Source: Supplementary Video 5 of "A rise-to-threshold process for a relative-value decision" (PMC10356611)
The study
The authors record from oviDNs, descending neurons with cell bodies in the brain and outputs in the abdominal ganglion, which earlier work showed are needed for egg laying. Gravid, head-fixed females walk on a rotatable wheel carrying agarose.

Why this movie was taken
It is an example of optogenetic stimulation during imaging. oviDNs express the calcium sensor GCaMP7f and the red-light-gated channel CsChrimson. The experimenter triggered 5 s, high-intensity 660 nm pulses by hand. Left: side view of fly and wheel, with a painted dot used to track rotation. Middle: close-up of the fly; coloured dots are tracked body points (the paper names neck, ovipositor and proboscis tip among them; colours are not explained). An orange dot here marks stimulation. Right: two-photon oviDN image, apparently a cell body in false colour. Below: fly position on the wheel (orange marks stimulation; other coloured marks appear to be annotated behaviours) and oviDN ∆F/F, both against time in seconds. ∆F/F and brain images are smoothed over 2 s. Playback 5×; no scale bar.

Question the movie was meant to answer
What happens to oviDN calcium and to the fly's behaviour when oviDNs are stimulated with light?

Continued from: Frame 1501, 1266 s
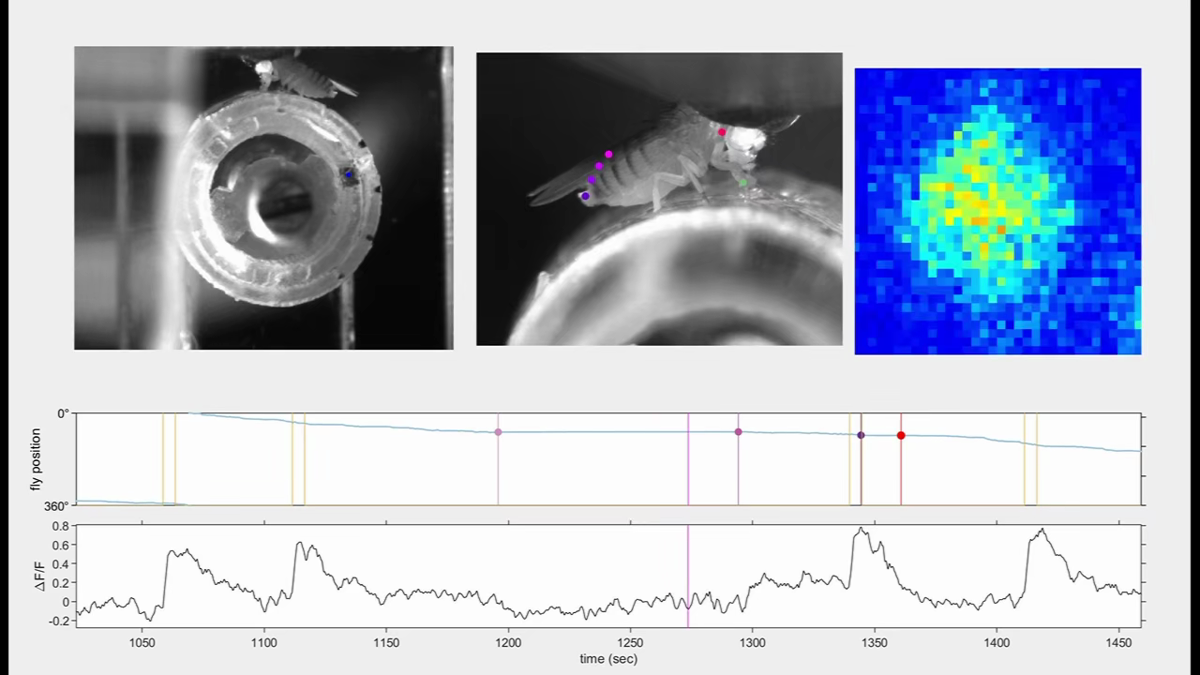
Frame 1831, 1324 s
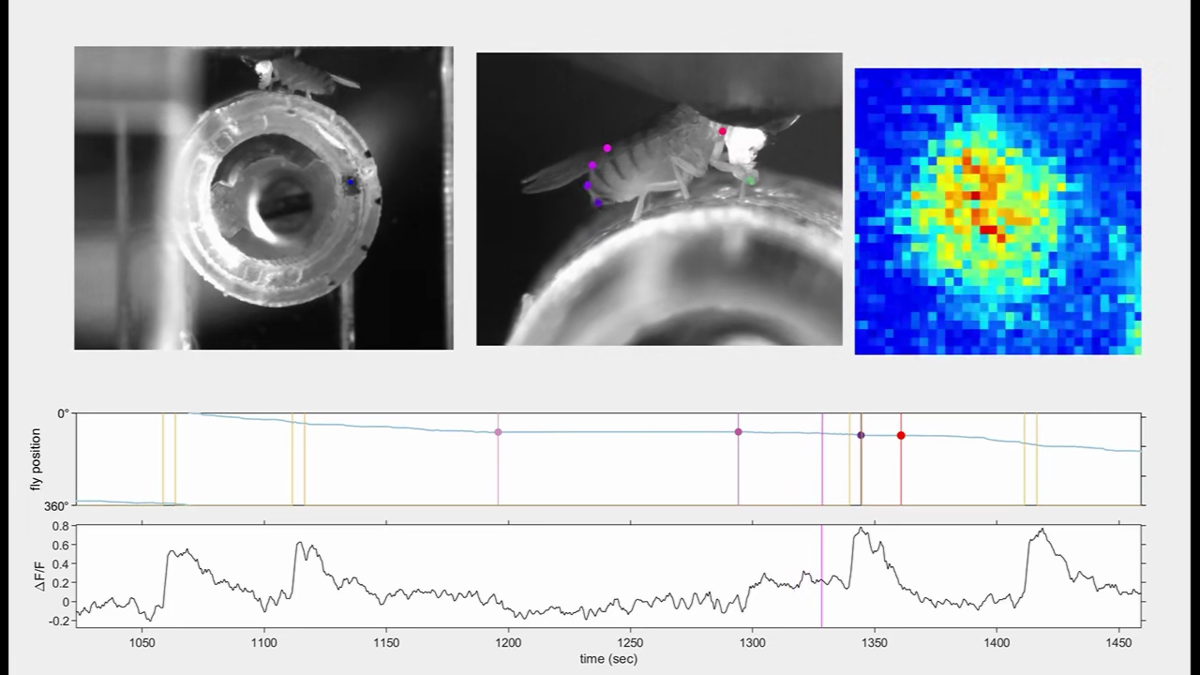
The oviDNs now become active on their own, as the female leaves her quiet spell and starts to move again. Her legs and the wheel stay still until about 1297 s on the plot's clock, though the abdomen slowly lowers from 1282 s and its pale tip tissue is drawn in; ∆F/F wavers around zero. An annotation near 1294 s probably marks the onset of searching. From about 1297 s ∆F/F steps up to roughly 0.2 within 5 s, and in the same few seconds her abdomen curls, her head and proboscis move and the wheel begins to creep. Smoothing prevents saying whether calcium or movement led. ∆F/F then stays between about 0.15 and 0.3 through 1328 s, and the cell body's GCaMP7f is visibly brighter throughout.

No light is on, so this rise is endogenous, well below the pulse peaks. In normal laying, exploration follows ovulation, so a uterine egg or the search itself may be exciting these neurons, perhaps along with release from the earlier inhibition; head movement is less likely to explain so sustained a rise.

Her abdomen repeatedly dips toward the agarose and lifts, which fits search or early bending. The next pulse will therefore add to activity already under way, making it a less clean test than I suggested.

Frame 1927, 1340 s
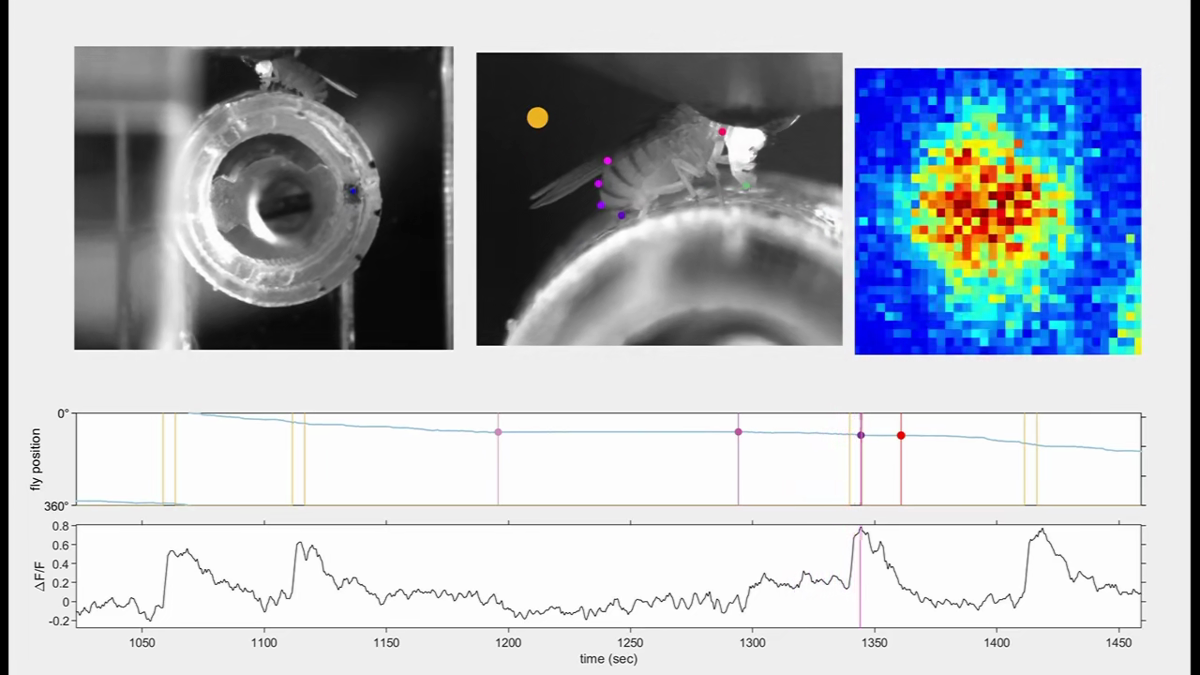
The third light pulse drives the oviDNs to their highest calcium so far, and the female again bends her abdomen to the agarose. From a standing level near 0.2, ∆F/F climbs to almost 0.8 by 1344 s on the plot's clock, with strong GCaMP7f brightening in the cell body. The rise, about 0.6, resembles the earlier ones, so the higher peak probably reflects CsChrimson drive adding to endogenous activity.

Before the light she dipped the abdomen toward the agarose and lifted it again three times within about 10 s, barely turning the wheel, while ∆F/F stayed near 0.2. These short bends look like probing of the substrate, made without matching calcium swings. She was straight when the pulse began and stayed so for about a second, then curled progressively, tip down within about 4 s. Another bend may have been due anyway, so timing alone proves little here.

An annotation coincides with this bend, perhaps marking it as the one that leads to laying. No egg is emerging yet; whether she holds this bend longer than her earlier probes is the next test.

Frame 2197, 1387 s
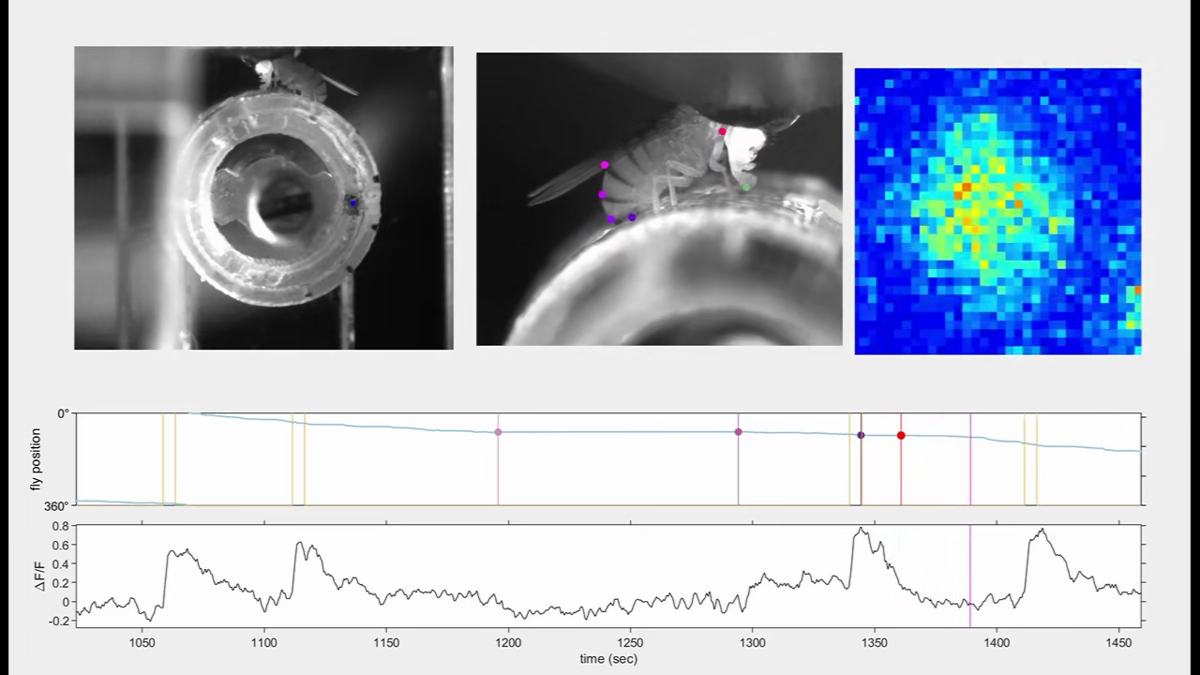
The female lays an egg, and the oviDNs lose both their light-driven and their endogenous activity. From about 1347 s on the plot's clock, some 3 s after the bend is complete and with ∆F/F still near 0.7, a pale mass appears at the ovipositor against the agarose: exposed ovipositor and probably the emerging egg. The authors' arrowhead points to it from about 1348 to 1380 s, and an annotation near 1361 s probably marks deposition. She keeps the abdomen bent with the wheel almost still, far longer than her brief probes. When she moves off after 1380 s, a pale sliver stays in the agarose and is carried back with the wheel, as expected of a largely buried egg.

GCaMP7f dims in the cell body as ∆F/F falls from nearly 0.8, with a rebound to about 0.6 near 1352 s, to below 0.2 by 1361 s and zero by about 1370 s. Calcium ends below its level before the pulse, so whatever sustained that activity, perhaps an egg in the uterus or the search, has probably ended. In this study's two unstimulated laying examples, ∆F/F likewise peaks, at 0.4 to 0.5, around laying and then falls.

This fits the idea that oviDN drive promotes laying only when an egg is ready, but she was already probing and might have laid anyway.

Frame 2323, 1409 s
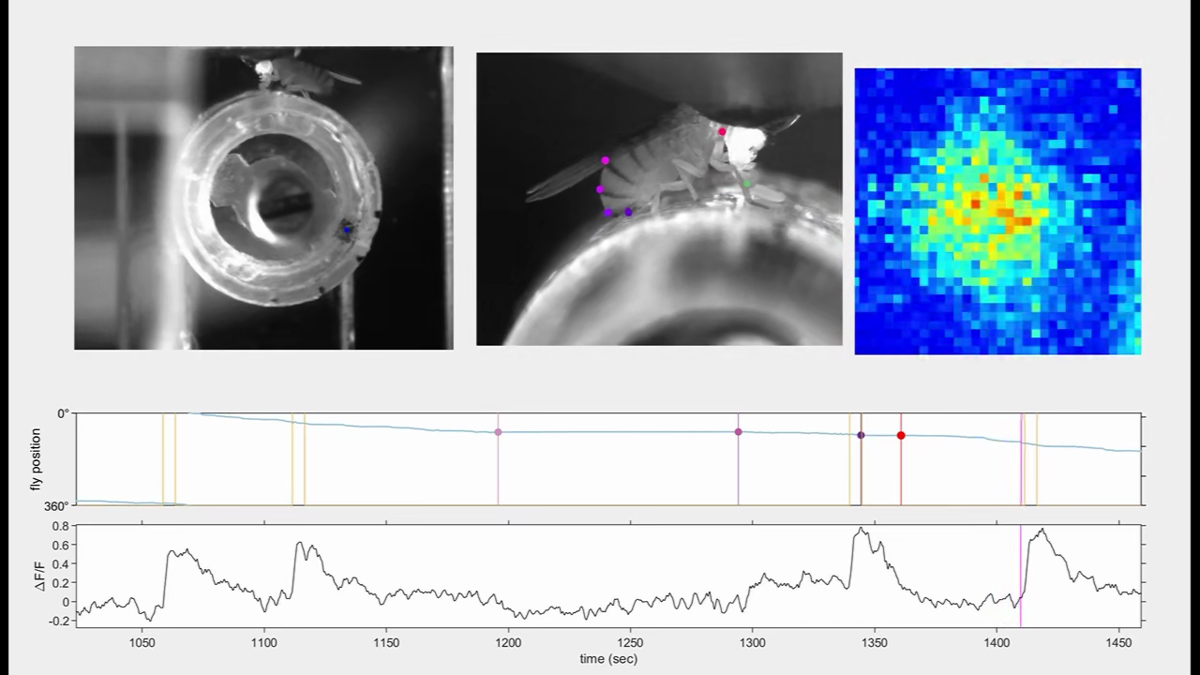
With the egg laid, the female walks on while her oviDNs stay at baseline. From about 1392 s on the plot's clock she steps forward and turns the wheel roughly 20°, faster than during the search before laying, yet ∆F/F only wavers around zero. GCaMP7f in the cell body fluctuates without a sustained rise, and the newly laid egg, a pale sliver in the agarose, is carried away behind her.

Walking alone is therefore unlikely to have produced the earlier plateau near 0.2. That activity more probably reflected an egg waiting in the uterus, or a search state tied to it, both of which would now be over. A smooth, pale, egg-shaped object comes toward her head as she advances; since it lies ahead of her, it is probably another egg from earlier.

Her abdomen stays curled apart from brief partial lifts, again without raised somatic calcium. In freely moving females, curling the abdomen while walking away is a regular step after egg expulsion (PMC10713638), so this curl may belong to that programme. The fourth pulse, about a second away, finds her uterus probably empty: a useful test of whether oviDN drive alone can yield an egg.

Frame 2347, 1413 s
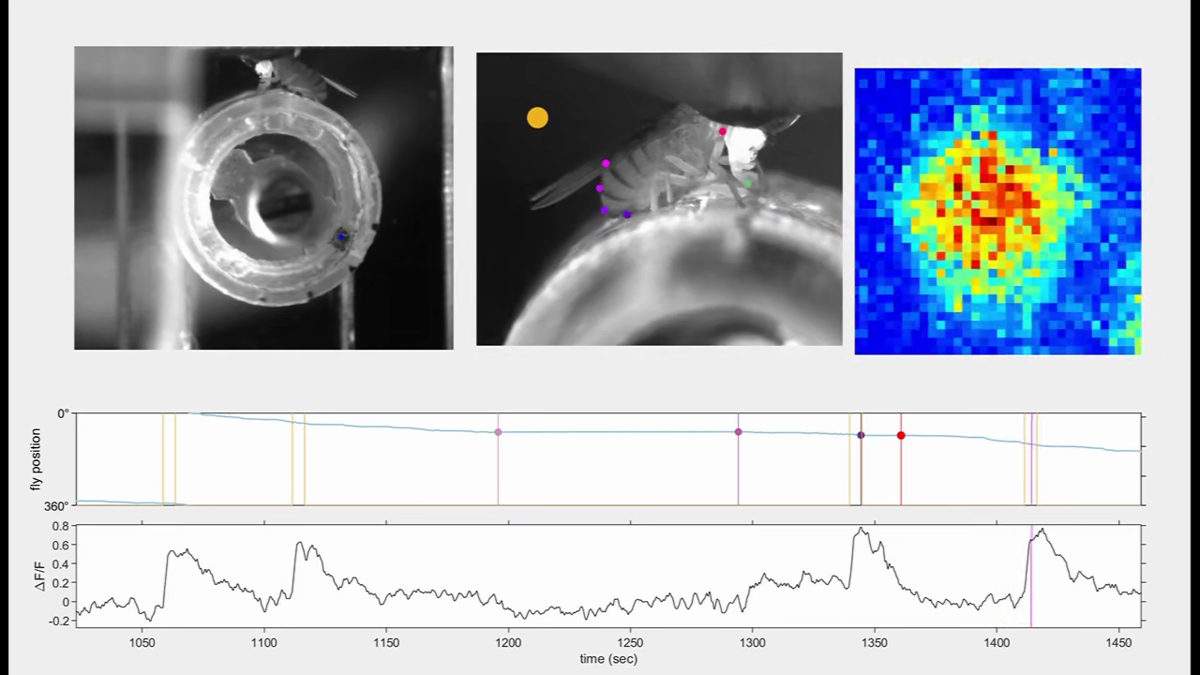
The fourth light pulse drives the oviDNs up from baseline, and the female bends again, this time probably with an empty uterus. She straightened and lifted the tip about a second before the stimulation dot appeared, so this lift is not a startle to the light. An unbent start to every pulse fits an experimenter waiting for that posture.

Under light the abdomen lowers at once and curls to the agarose within about 2 s, as GCaMP7f brightens in the cell body and ∆F/F passes 0.6 by 1414 s on the plot's clock. Four bends following four pulses favour oviDN recruitment of abdominal circuits, although she often re-curls spontaneously, and she also steps and turns the wheel slightly here.

The pre-drawn peak nears 0.8 from roughly zero, which weakens my suggestion that endogenous activity raised the third peak. No egg is emerging.

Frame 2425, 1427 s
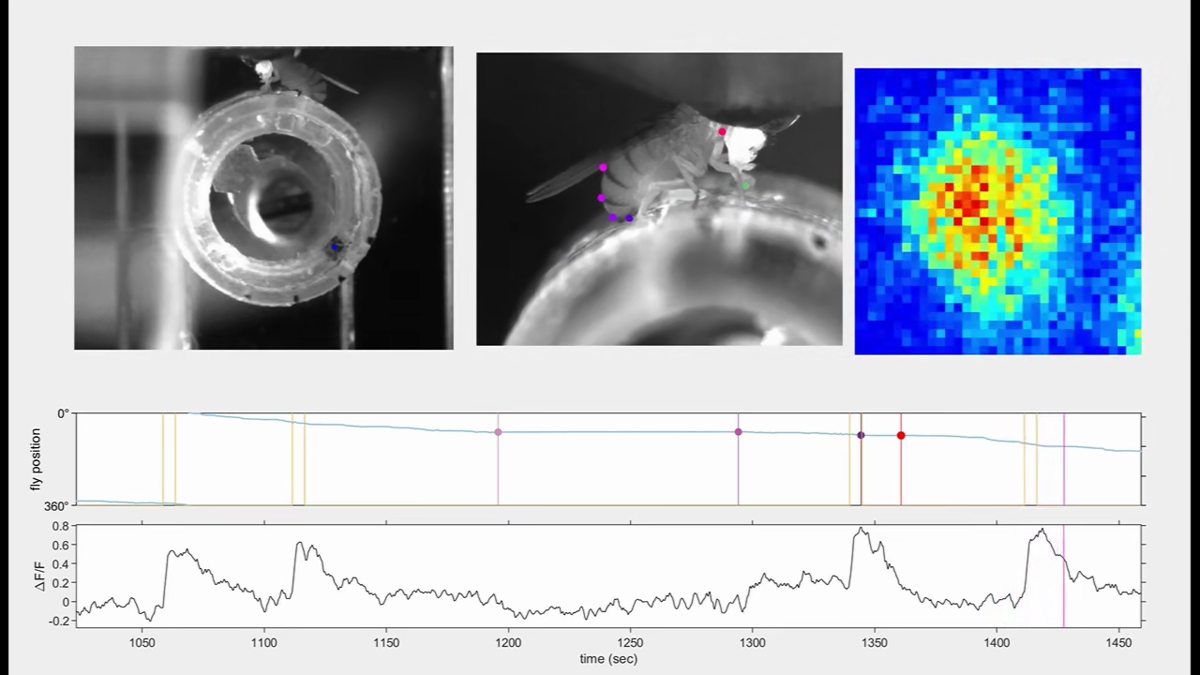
The oviDNs pass their peak and begin to recover, while the female bends without evident egg deposition. GCaMP7f keeps brightening in the cell body until about 2 s after the light goes off, partly through smoothing, with ∆F/F near 0.77. It then dims to about 0.45 by 1428 s on the plot's clock. The abdomen stays curled with its tip at the agarose except for one quick lift off it near 1422 s, after which it curls straight back. That lift comes with ∆F/F still about 0.6, so strong somatic calcium does not lock the abdomen down, and a simple calcium threshold cannot explain every release.

A bend and strong oviDN drive are thus both present for longer than the few seconds that separated the third bend from its emerging egg, yet no new egg appears at the ovipositor and no deposition is annotated. An empty uterus would explain this, although its contents cannot be seen. The pale object beneath her body lies ahead of the ovipositor and is the earlier egg she approached.

She steps forward until about 1420 s; from about 1424 s her legs and the wheel are nearly still. The longest quiet hold thus comes with standing, as it did during laying.

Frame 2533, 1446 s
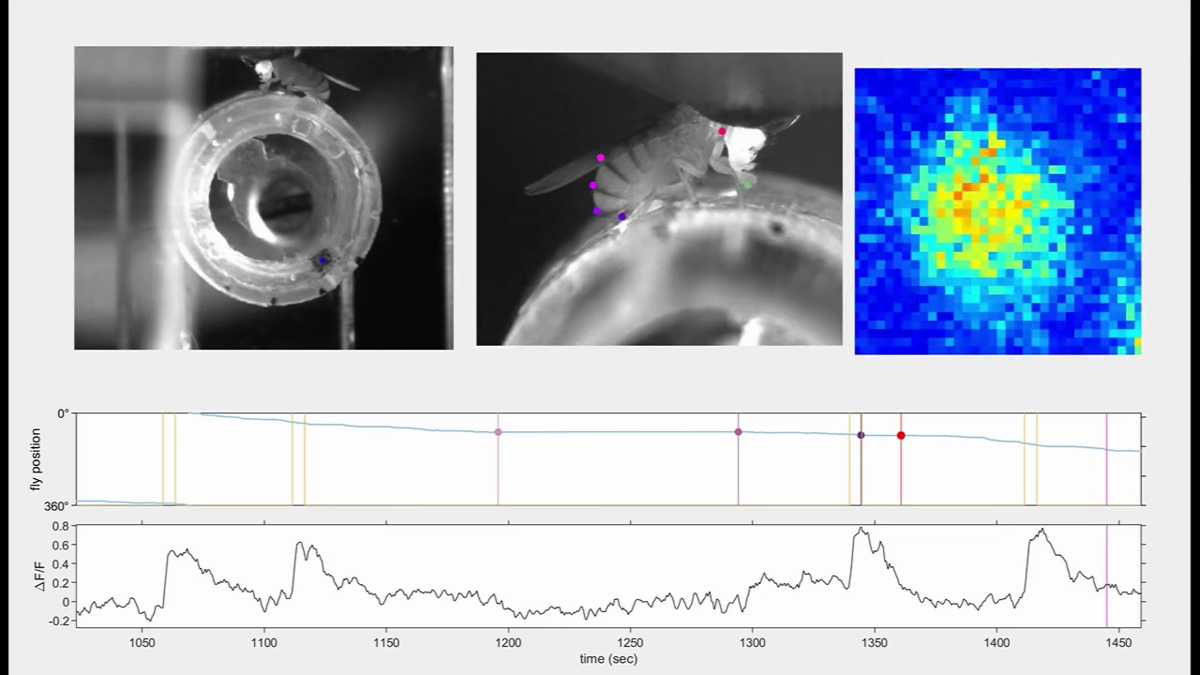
The fourth bend ends without evident egg deposition as oviDN activity fades. The abdomen stays curled until about 1436 s on the plot's clock, some 14 s after the quick lift at 1422 s and about 24 s after light onset. The third bend showed an emerging egg within a few seconds and its deposition mark after roughly 16 s, so too short a hold is an unlikely explanation. Just after 1436 s the abdomen abruptly straightens and lifts. An empty uterus remains the best explanation, though its contents are unseen.

GCaMP7f dims in the cell body as ∆F/F falls from about 0.45 to 0.15. The lift comes near 0.25, close to the 0.2–0.3 at which the two earlier eggless bends were released, so falling drive may contribute to ending light-evoked bends. It cannot govern every movement: she lifted briefly at about 0.6, and after wavering she lowers the abdomen again from about 1442 s and touches the agarose by 1446 s while calcium is lower still.

She steps forward before and during the re-curl. The earlier egg is carried back by the wheel to just ahead of the ovipositor, with marked agarose trailing behind it under the tip; no new egg emerges.

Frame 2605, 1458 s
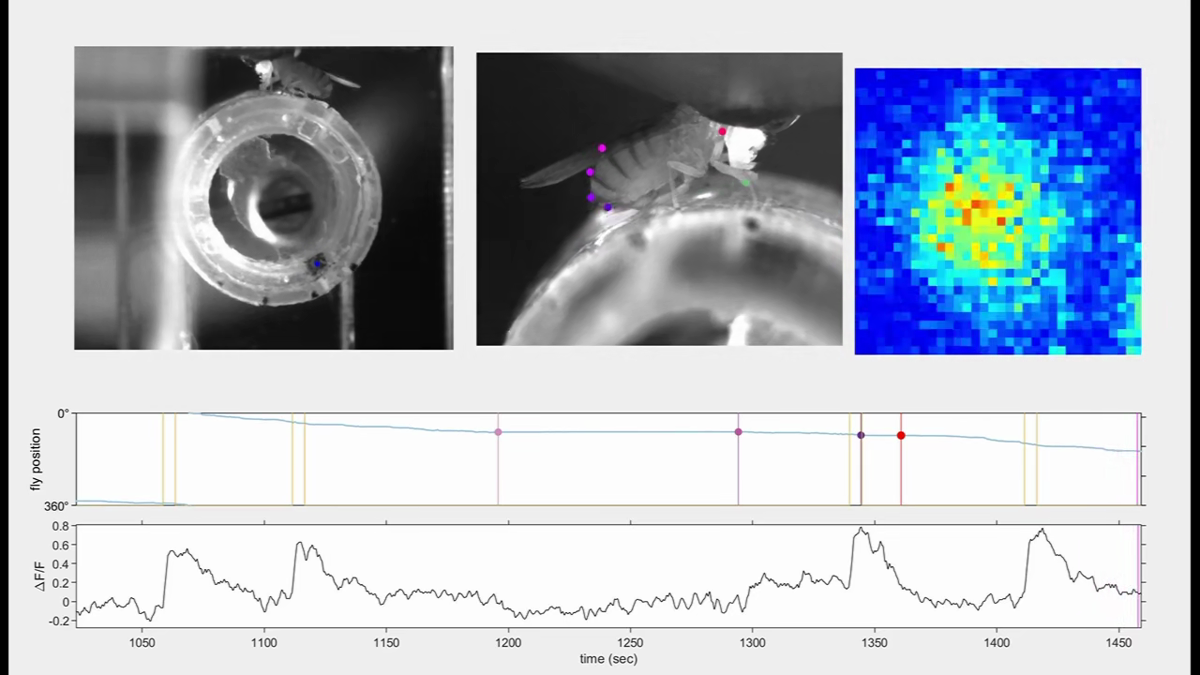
The oviDNs settle near baseline while the female makes another bend of her own, without light and without laying. She steps until about 1450 s, then stands nearly still with her abdomen curled and its tip on the agarose. By 1458 s she has moved a leg and partly straightened, lifting the tip. Over this time ∆F/F wavers from just under 0.2 to about 0.1, and the cell body's GCaMP7f flickers without a sustained change. A curl of about 12 s at such low calcium again points to other inputs to the abdominal circuits, though weak oviDN output cannot be excluded. The pale material beneath the tip was already on the agarose, carried there with the earlier egg.

Across the movie, all four pulses raised oviDN calcium and were followed by bends, but only the third was followed by an egg, after apparent ovulation and search. That fits oviDN drive promoting bending, with laying also needing an egg ready. Her spontaneous curls, the probing already under way and the lack of a light-only control here keep this suggestive.

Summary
OviDNs carry commands from the brain to abdominal motor circuits. In this gravid female, red light through CsChrimson raised their GCaMP7f signal at about 1059, 1112, 1340 and 1412 s on the plot's clock. ∆F/F peaked near 0.5–0.8 and decayed over tens of seconds. After each pulse her straightened abdomen curled to the agarose within about 1 to 4 s.

Between pulses she walked intermittently and lifted and curled her abdomen repeatedly with little somatic calcium. From about 1192 s she stopped walking and slowly stretched her abdomen, probably ovulating, while ∆F/F dipped to about −0.1; it recovered by about 1250 s. At about 1297 s she moved again, probably searching, and oviDN activity rose unaided to roughly 0.2. The third pulse added to this: pale material, probably the emerging egg, showed at the ovipositor from about 1347 s, deposition was probably marked near 1361 s, and a pale sliver stayed behind in the agarose when she walked on. Calcium fell to zero. The fourth pulse evoked strong calcium and about 24 s of bending, interrupted by one quick lift, but no evident egg, probably because her uterus was empty.

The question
The movie answers the calcium part clearly: every pulse produced a steep oviDN rise outlasting the light (plot times 1059–1070, 1112–1120, 1340–1345 and 1412–1420 s). It answers the behaviour part only partly. Four bends followed four pulses, each from an unbent start, which favours oviDNs driving abdominal bending. Only the third was followed by an egg (arrowhead about 1348–1380 s), after apparent ovulation and search, so laying probably also needs an egg ready. In other work too, most oviDN stimulations gave ovipositor contact or burrowing without an egg (PMC10713638). However, she often curled without light (for example at 1100 s), most of her spontaneous lifts ended by themselves within about 1 to 6 s, she was already probing before the third pulse, and no light-only control appears.

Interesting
First, oviDN calcium dipped during the presumed ovulation, then stayed near 0.2 during search and fell to zero after laying. The study's two unstimulated laying examples show a similar course: a dip to about −0.2 after the corresponding first mark, a peak of 0.4–0.5 around laying, then a fall. Ovulation may inhibit oviDNs, and a uterine egg or search state may excite them. Confidence is moderate for the course and low for its cause. Averaging many events, imaging the uterus and silencing uterine sensory neurons would test this.

Second, she curled for 10 s or more at near-baseline somatic calcium, even holding contact without laying. Other descending or local inputs may drive this posture; touching the substrate during exploration and curling while walking off after laying are described in freely moving females (PMC10713638). I am fairly sure of the dissociation, but not of its cause, since weak output may be invisible in the cell body. Silencing oviDNs while scoring curls, and imaging their axons, would help.

Third, the three eggless bends after light ended at ∆F/F near 0.2–0.3, which might suggest a drive threshold for holding a bend. But she lifted briefly at about 0.6 in the fourth, and held the laying bend down to zero, so a simple threshold is unlikely. Varying pulse strength and duration, with no-CsChrimson controls and electrophysiology, would separate firing from slow calcium clearance.

